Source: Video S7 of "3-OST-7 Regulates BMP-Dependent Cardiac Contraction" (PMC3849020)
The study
The authors use morpholino knockdown in zebrafish embryos to ask what 3-OST-7, an enzyme that adds a rare sulfate group to heparan sulfate chains, does in the developing heart. They examine heart contraction, electrical activity, calcium, sarcomeres and signalling.

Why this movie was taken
It is the control for calcium imaging of hearts in intact 3-OST-7 knockdown embryos. The embryo is Tg(cmlc2:gCaMP)s878, with a calcium sensor driven by a heart muscle promoter, injected with a control 3-OST-3Z morpholino and imaged at 48 hours after fertilization. BDM was applied before imaging to separate electrical activity from mechanical movement. Single-plane widefield fluorescence, 40× air objective, acquired at 30 ms per frame; whether the movie file keeps that interval is not stated. Each pixel is normalized between its own minimum and maximum over the series and shown in false colour: white/red is high (described as depolarization), blue/black is low (repolarization). One panel; the atrium is on top according to the caption. No scale bar given.

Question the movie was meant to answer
How does the calcium signal change over space and time in the heart of a control embryo?

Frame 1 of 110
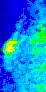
The heart of this two-day-old control embryo is a two-chambered muscular pump, with the atrium above and the ventricle below, joined by the atrioventricular canal. In zebrafish hearts of this age, pacemaker cells at the venous inflow start each beat; excitation spreads through the atrium via gap junctions, slows at the canal so the atrium can empty first, then sweeps the ventricle toward the outflow (PMC2430899). In each cardiomyocyte, depolarization opens L-type calcium channels, and calcium rises to activate the sarcomeres before being pumped or exchanged away. The myocardial gCaMP sensor reports that calcium rise, a slower stand-in for voltage. BDM blocks force generation, so signal changes should mainly reflect calcium. This control asks whether excitation crosses both chambers in normal order, a baseline for 3-OST-7 knockdown.

Now most of the myocardium appears to be between calcium peaks, at low to intermediate levels, while one group of cells at the heart's outer edge, midway along the field, is clearly higher. Lying beyond the atrium, it is probably ventricular muscle, either beginning to activate or still recovering; one frame cannot say which. Apparent level also depends on how much muscle is in focus at each point, so the patch is not necessarily richer in calcium per cell than its neighbours.

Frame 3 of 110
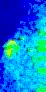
The edge patch now looks like tissue clearing calcium from an earlier peak rather than starting a new one: its relative gCaMP signal falls step by step while the patch stays in place. This favours the "still recovering" option left open earlier. The upper tissue, on the atrial side, also settles, with more of its outer margin reaching the bottom of its range. No activation front crosses either chamber, so the heart is probably late in the gap between beats.

Underneath, SERCA is probably returning calcium to the sarcoplasmic reticulum while the sodium-calcium exchanger exports it; in other work, zebrafish embryos lacking the cardiac exchanger cannot clear calcium properly and fibrillate. The patch may lag because it activated later or clears calcium more slowly, though the sensor's own slow decay would stretch the fall too. Elsewhere, intermediate signals shift without a consistent direction, so they do not show propagation.

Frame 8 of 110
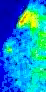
A new beat has started in the atrium. Atrial cells near the upper outer margin show only a faint gCaMP rise at first; over the next two frames calcium climbs steeply there and the active area widens, its leading edge advancing toward the canal. Cells just ahead remain low, as expected if depolarization passes from cell to cell through gap junctions and opens L-type channels in each myocyte in turn. The rise takes a couple of frames, far faster than the patch's decline, probably because channel opening raises calcium abruptly whereas pumps and exchangers remove it gradually.

The first visible site need not be the pacemaker: excitation may have entered from outside this focal plane.

The midway edge patch keeps shrinking to a small remnant, supporting recovery from the previous beat. Its late clearance overlaps the new atrial upstroke, so the chambers are out of phase. The ventricular side shows no organized front yet.

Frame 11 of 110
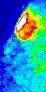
Calcium is now high across the visible atrium, and excitation appears to have reached the chamber's lower limit. Over the first two frames the gCaMP front moves toward the canal, with the inner side leading the outer wall by a frame or less at each level. The front then barely advances, while cells behind it keep rising. The outer wall already shows the highest level although it was not recruited first, so level here probably reflects how much muscle lies in the light path rather than activation order. Every region's calcium keeps climbing for several frames after the front passes, as expected when each myocyte's calcium transient follows the arriving depolarization.

The sharp halt probably marks the atrioventricular boundary. In other work, the calcium wave slows dramatically at the canal in hearts of this age (PMC2430899), partly through low-conductance gap junctions, giving the atrium time to empty. The atrium's edge in this focal plane could also create that border, so delay is not proven yet.

Tissue beyond it shows no organized rise. The fading midway patch lies past this border, which supports ventricular muscle finishing its previous beat.

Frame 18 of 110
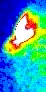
Excitation has probably begun to cross the atrioventricular canal. The atrium fills first: its lower part reaches the top of the scale before the middle does, though the middle was recruited earlier, and most of the chamber then holds near its highest level without clear loss. The front stays almost stationary at the lower border for a few frames. Calcium then rises just beyond, at the outer corner, and a narrow tongue of active tissue advances into the tissue past the atrium. The short step from lower atrium to tongue takes between four and five frames, about as long as the wave needed to cover the whole visible atrium.

That pause and restart favour slow canal conduction over a mere focal-plane edge. In other work, canal myocardium at this age is enriched for connexins whose mammalian counterparts form low-conductance gap junctions (PMC8558220), so each canal cell probably takes longer to bring the next to threshold.

The tongue now reaches the upper end of the earlier midway patch, which had returned to low levels before this new wave arrived. The weaker, broader rise along the rest of the border may partly be scattered light. Most of the tissue on the ventricular side remains without a strong signal.

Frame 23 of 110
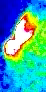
Calcium has now risen through the second chamber, so this control heart shows atrium-to-ventricle conduction. The rounded lobe beyond the atrium is the visible ventricle, and it fills within about five frames. The wave enters at the canal, recruits the tissue nearest it first, passes the middle of the lobe, and reaches the outer wall and far end one to three frames later. A band along the outer side soon becomes the highest, although its cells begin rising no earlier than the middle; that band probably has more muscle in the light path. The inner lower part climbs more slowly and is the last of the lobe to approach a high level. This canal-to-far-end spread fits other work with the same sensor line, where the ventricle at 48 hours conducts in a simple linear path from canal to outflow (PMC2430899). The notch between lobe and atrium probably marks the canal.

Tissue just past the far end is only starting to rise as the lobe fills. The speckled tissue around it stays in the lower-middle of the scale and is probably mostly non-cardiac.

The atrium stays mostly near peak, so the chambers' transients overlap. Only its upper inner margin slips slightly, perhaps the start of calcium clearance.

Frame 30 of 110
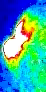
The atrium has begun to recover while the ventricle holds its calcium peak, so the two chambers are moving out of phase. The gCaMP signal falls first at the atrium's upper end and along its inner side, and over these frames the loss spreads toward the outer wall and the canal, leaving a narrowing strip of high calcium. This confirms that the slight dip seen earlier was the start of clearance.

The decline is gradual, unlike the upstroke of a few frames, as expected if L-type channels have closed and SERCA and the sodium-calcium exchanger are removing calcium. Recovery runs broadly from the inflow end toward the canal, following the order of activation. The outer wall stays high longer; its transient may last longer, or thicker or overlapping wall may keep it above the top of the scale.

The ventricle's last inner, lower cells join the plateau within a few frames, then most of the chamber barely changes. Beyond its far end a weaker signal now rises, each level reaching half its own height later than the one before, over about five frames. Scattered light would have risen together with the ventricle, so excitation is probably creeping into the distal ventricle toward the outflow tract, where conduction at this age slows sharply in other work (PMC2430899).

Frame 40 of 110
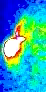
The atrium is now well into calcium clearance while the ventricle still holds its plateau. The atrial outer wall, the last part near peak, loses signal from its upper end downward and from its inner side outward. By the end, only a small remnant beside the canal stays close to maximum. Within this wall, recovery therefore runs from the inflow side toward the canal, the same general direction as activation, though the wall as a whole still lags the inner atrium.

A wedge of tissue at the atrioventricular border stays high after the atrium above it falls. This wedge first rose together with the lower atrium, before excitation crossed the canal, and topped out only as the canal and ventricle activated. It is therefore probably the junction, where signals from lower atrium and from canal or ventricular wall add, rather than a single late-activated group of cells.

The ventricle's plateau fits other work at this age, in which ventricular action potentials have an overt plateau phase (PMC2430899) that would keep L-type calcium entry going. The saturated top of the scale could hide early decline. The weak signal in the distal ventricle has stopped rising and slips toward the end, and the inner lower margin also slips slightly in the last few frames, possibly the first ventricular clearance.

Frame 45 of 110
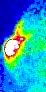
The ventricle has started to clear calcium, confirming that the slight slip at its inner lower margin was real. Despite some frame-to-frame flicker, near-peak gCaMP signal retreats from the inner side toward the outer wall, which still holds at the top of the scale. The weak distal region is also falling, although it was the last to activate, so ventricular recovery is not simply replaying activation. Outer-wall myocytes may have longer action potentials or slower calcium removal, but part of the contrast is probably optical: where more muscle lies in the light path, the signal stays above the clipped top for longer.

The atrial outer wall loses its last near-peak cells beside the canal. The junctional wedge also declines, separating from the ventricular plateau until only its inner tip remains high. Falling after most of the atrium but before most of the ventricle, it behaves as an overlap of the two chambers would.

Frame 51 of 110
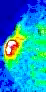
The ventricle is now well into calcium clearance, again unevenly. The near-peak gCaMP zone keeps retreating from the inner lower side, and by the end a notch has cut into its middle, leaving a curved band from the canal end along the outer wall. This band's outer edge now slips too, so even the longest-lasting cells are beginning to recover. Their L-type channels have probably mostly closed, leaving SERCA and the sodium-calcium exchanger to dominate, though slow sensor decay would also stretch the fall.

The junctional wedge declines gradually, with flicker, from upper-intermediate to intermediate levels while the band persists, so it keeps leaving its peak ahead of the outer ventricle. The weak signal in the distal ventricle drops toward half its height in the same frames. That region activated last and is now recovering before the outer wall, so its transient is clearly shorter in this view.

The atrial outer-wall strip keeps fading and no new atrial front appears, so the atrium remains between beats while the ventricle finishes its transient.

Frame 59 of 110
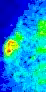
The ventricle's longest-lasting cells have now passed their plateau and are clearing calcium. The near-peak outer band thins and breaks into two remnants, one near the canal and one farther along the outer wall, and by the end both have dropped to upper-intermediate levels. The remnants alternate in strength between frames, so neither clearly recovers first. Falling in place without a moving front fits each myocyte removing its own calcium, probably through SERCA and the sodium-calcium exchanger, rather than a propagated event.

The junctional wedge fades further, leaving a low patch separate from the ventricle, again ahead of the outer ventricular wall. The weak distal signal is nearly gone.

The shrinking outer-wall remnant now resembles the opening edge patch in place and slow decline, which confirms that patch as ventricular outer wall finishing its previous beat. The atrium stays low with no new front, so the heart is again approaching the gap between beats.

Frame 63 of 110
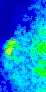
The heart is settling into the gap between beats, with the last ventricular muscle still clearing calcium. Over these four frames the outer-wall remnant falls from upper-intermediate to intermediate relative gCaMP signal, losing its inner side first and leaving a thin strip along the wall. This continues the inner-to-outer order of ventricular recovery. The strip's strength barely changes in the last two frames, so the decline may be slowing, as expected if calcium extrusion and sensor unbinding slow as calcium nears its resting level.

The canal patch merges into the low background within two or three frames, finishing before the ventricle. The low zone on the atrial side widens inward from the outer margin, and no new front appears, so the atrium is probably close to full diastolic recovery.

This pattern closely matches the opening frames, which supports a repeating rhythm. If it is regular, the next atrial upstroke should follow within several frames.

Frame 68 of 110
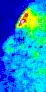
The atrium has started its second visible beat while the ventricle is still finishing recovery from the first. Calcium rises faintly in upper outer atrial muscle, then climbs steeply over the last two to three frames as the gCaMP front widens inward and advances toward the canal. Outer-wall cells lead in level, while muscle just ahead stays low, as expected if gap-junction current recruits myocytes in sequence.

The same starting region and direction as before make a chance ectopic focus unlikely and favour a stable pacemaker, probably at the inflow, outside or beside this view. The predicted upstroke arrived on time, about 60 frames after the last. At 30 ms per frame that means roughly 33 beats per minute, far slower than usual at this age, so the file may not keep every frame, or BDM or cooling may have slowed the heart.

The ventricular outer-wall remnant falls in place to lower-intermediate levels, with no new front there.

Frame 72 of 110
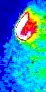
Atrial excitation has spread to the atrioventricular border for the second time, by nearly the same path as before. The gCaMP front advances first along the inner side, the outer wall follows within about a frame, and the front then almost stops at the lower margin while atrial cells behind it keep raising their calcium. The same halt in two beats supports a fixed slow-conducting canal, although a focal-plane edge would also recur.

The outer wall and lower margin reach the top of the scale before the middle, as in the first beat, although the middle starts rising earlier than the lower margin. Its climb is slower and its ceiling lower, probably because less muscle lies in the light path or because overlapping walls blend early and late signals.

The ventricular remnant sinks into the low background as the atrium fills. That ventricle has therefore largely cleared its calcium and has probably recovered excitability before the next impulse arrives. The faint rise just past the border is probably scattered light; no ventricular front is visible yet.

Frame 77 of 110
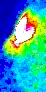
The second impulse has crossed the atrioventricular canal and is entering the ventricle, so both visible atrial beats conduct. Calcium first rises in a small bulge of muscle just past the outer part of the atrial border. Over about three frames this grows into a short tongue that creeps forward as its relative gCaMP signal climbs. Then, within roughly one frame, most of the rounded ventricular lobe rises to upper-intermediate levels, while the tongue nears its maximum.

This slow creep followed by a quick, broad rise fits a change from poorly coupled canal myocytes to faster-conducting ventricular muscle. Scattered light from the tongue may add to the lobe's signal, but its rounded outline argues for real ventricular activation. The route and the delay of about ten frames after atrial onset resemble the first beat, strengthening the case for a fixed canal delay over a focal-plane edge.

Meanwhile the atrial middle fills in to near peak, leaving the upper inner side lower; the atrium is therefore still high as the ventricle starts.

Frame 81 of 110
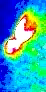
The second impulse has now activated most of the visible ventricle, so both atrial beats seen starting in this control are followed by a ventricular response. Calcium climbs across the rounded lobe in about four frames, and the order repeats the first beat: tissue at the canal is recruited first, the middle of the lobe next, and the outer wall and far end a frame or two after that. The outer side again becomes the highest band early, without starting earlier, and the inner lower part still lags in level. Recurrence makes this sequence a property of the tissue rather than noise, and fits a wave running from canal toward outflow once past the slow canal. The weak region beyond the far end has barely begun to rise, as before.

The waist on the outer side remains lower between the two active chambers, consistent with the canal.

Meanwhile the atrium's upper inner muscle slips further from peak, with some flicker, while its outer wall stays high. Atrial calcium clearance is therefore probably beginning where it did last time, before the ventricle has finished filling.

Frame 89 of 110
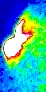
The ventricle completes its second activation and settles onto its calcium plateau while the atrium recovers, so the chambers separate in phase again. The lagging inner lower ventricular cells reach near peak within about three or four frames. After that the lobe barely changes apart from flicker along its inner margin, which is too small to count as clearance. L-type calcium entry during the plateau of the ventricular action potential probably sustains this, though the clipped scale would hide small declines.

In the atrium, near-peak gCaMP signal retreats gradually from the upper inner muscle, leaving a narrowing outer-wall strip and a wedge beside the canal. The first beat left the same two regions, so their late recovery is reproducible, from longer transients, thicker muscle in the light path, or a fixed overlap of the two chambers at the junction.

The weaker signal beyond the ventricle's far end also returns, and again its successive levels rise one after another, trailing the lobe by several frames. A second delayed, ordered rise supports slow conduction through the distal ventricle toward the outflow rather than scattered light. Both beats thus follow one sequence, with atrial clearance under way before ventricular clearance.

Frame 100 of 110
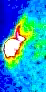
The atrium is now well into its second calcium clearance, while the ventricle holds its plateau and only begins to recover at the end. The atrial outer wall loses near-peak gCaMP signal from its upper end and inner side, slowly at first. Over the last few frames the remaining strip drops out along its length, leaving the junctional wedge high and a thin, lower seam between it and the ventricle. The wedge again outlasts the atrium above it, as expected where atrial and ventricular signals add at the canal.

The ventricle's inner lower margin starts to retreat in the last two to four frames, with a small notch appearing. This is the same site as before and about the same time after ventricular activation, a little over 20 frames. Plateau length therefore looks similar in both beats, probably set by how long L-type channels stay active before SERCA and the sodium-calcium exchanger dominate.

The weak distal signal stops growing and fades slightly in these frames, so the part of the ventricle that activated last is again among the first to decline.

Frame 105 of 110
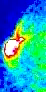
The ventricle's second calcium clearance is becoming established, starting again on its inner lower side. The notch first seen there nearly refills, reappears and wavers, then persists and deepens over the last two frames. Clearance onset is therefore uncertain by a few frames, so the earlier match in plateau length is only approximate. The outer wall and canal end stay near maximum, as in the first beat, so inner muscle again recovers first. Its L-type channels may close sooner or its calcium removal may be faster, although wall overlap in this plane could still contribute.

The canal wedge also shrinks, with flicker, until only its inner tip stays near peak, and the atrial outer-wall strip fades in place to upper-intermediate levels. The same configuration appeared about 60 frames earlier, matching the interval between atrial upstrokes. Recovery thus appears to repeat with the beat as reliably as activation does. No new atrial front is visible.

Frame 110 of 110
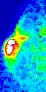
The ventricle is now firmly into its second calcium clearance. Near-peak gCaMP signal retreats from the inner side, with brief flicker, to a curved band from the canal end along the outer wall. In the last two frames the band's outer edge slips too, and a notch nearly splits it in two, as in the first beat. Falling in place over many frames fits each myocyte removing its own calcium, probably through SERCA and the sodium-calcium exchanger, with slow sensor decay stretching the fall.

The junctional wedge leaves its peak first, dropping to upper-intermediate levels while the outer ventricle stays high, as in the first beat. The atrial outer-wall strip fades and no third front appears; at the earlier interval, none is due yet.

The movie ends before this recovery finishes. Still, this control heart shows two atrial waves, each delayed near the canal, then conducted through the ventricle to a slowly activating distal end, with a similar regional recovery. That is the baseline for judging 3-OST-7 knockdown, although the clipped display and uneven thickness of muscle in focus prevent comparison of absolute calcium levels.

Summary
In this control heart, cardiomyocytes pass excitation from atrium to ventricle, and each region's calcium rises within a few frames and then clears slowly. The movie opens with ventricular outer-wall muscle finishing an earlier beat. Atrial gCaMP signal rises at about frames 6–8 and reaches the atrioventricular border by frame 11. The wave needs four to five frames to cross the short canal region, about as long as it took to cover the whole visible atrium. It then fills most of the ventricle from the canal outward (frames 16–23) and creeps into the distal end, probably toward the outflow, by about frame 27. The atrium clears from its upper inner side (frames 23–45) while the ventricle holds a plateau. The ventricle clears from about frame 40, leaving outer-wall remnants at frame 59. A second atrial wave starts near frames 66–68, enters the ventricle by frame 77 and fills most of it by frame 81. Ventricular clearance is under way again at frame 110. Upstrokes probably reflect gap-junction spread and L-type calcium entry, with recovery by SERCA and sodium-calcium exchange; the movie tests none of these. Beats are about 60 frames apart, or 1.8 s if the 30 ms interval holds.

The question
Calcium travels as an ordered wave from atrium to canal to ventricle to distal ventricle, and each of the two atrial waves seen starting is followed by a ventricular response. The movie answers clearly on sequence: the atrium fills at frames 7–11 and 66–71, excitation slows at the border (half-rise 11 to 16 and 70 to 75), and the ventricle fills at frames 16–23 and 75–81. This matches the canal delay, linear canal-to-outflow spread and outflow slowing reported for the same sensor line at 48 hours (PMC2430899). Recovery follows the same chamber order, atrium before ventricle (frames 30–63 and 89–110). It answers only partly on exact speeds, pacemaker position and calcium amounts, because of the single plane, the uncertain frame interval and the display. In this file only muscle reaches the top of the scale, where it clips, while body tissue stays low to intermediate; the described per-pixel scaling is therefore not what is shown, and level partly reflects how much muscle is in focus. On its own, this movie shows only the baseline.

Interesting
1. The distal end of the ventricle activates last yet recovers early. Its signal rises in order of distance, about frames 22–27 and 81–87, several frames after the main lobe, so it is not just scattered light; it is half recovered by frames 51–54, while outer-wall muscle stays high until about 58. Slow conduction toward the outflow is the likely cause of the late rise. I am fairly sure of the order, less sure how much longer the outer-wall transient really is, because its peak is clipped. Unclipped voltage and calcium mapping on a light-sheet microscope, with an outflow marker, would decide.

2. A wedge beside the canal stays high after the neighbouring atrium falls, then declines before the outer ventricle (frames 40–51 and 100–110). It is not simply late-activated canal muscle: it rises with the lower atrium (frames 10–12 and 70–71), then gets a second step as the canal and ventricle activate. A sum of the two chambers' signals describes it better than either alone. Moderately sure; optical sectioning with a canal marker such as a tbx2b or bmp4 reporter would test this.

3. The apparent rate is about 34 beats per minute at 30 ms per frame, against 137 ± 8 reported elsewhere at 48 hours (PMC13262856). The knockdown recording of the same series repeats about every 45 frames, also slow on that assumption, so BDM, cooling or an altered frame interval is more likely than an effect peculiar to this embryo; low confidence that the rate is physiological. Timestamped recordings with and without BDM, at controlled temperature, would decide.

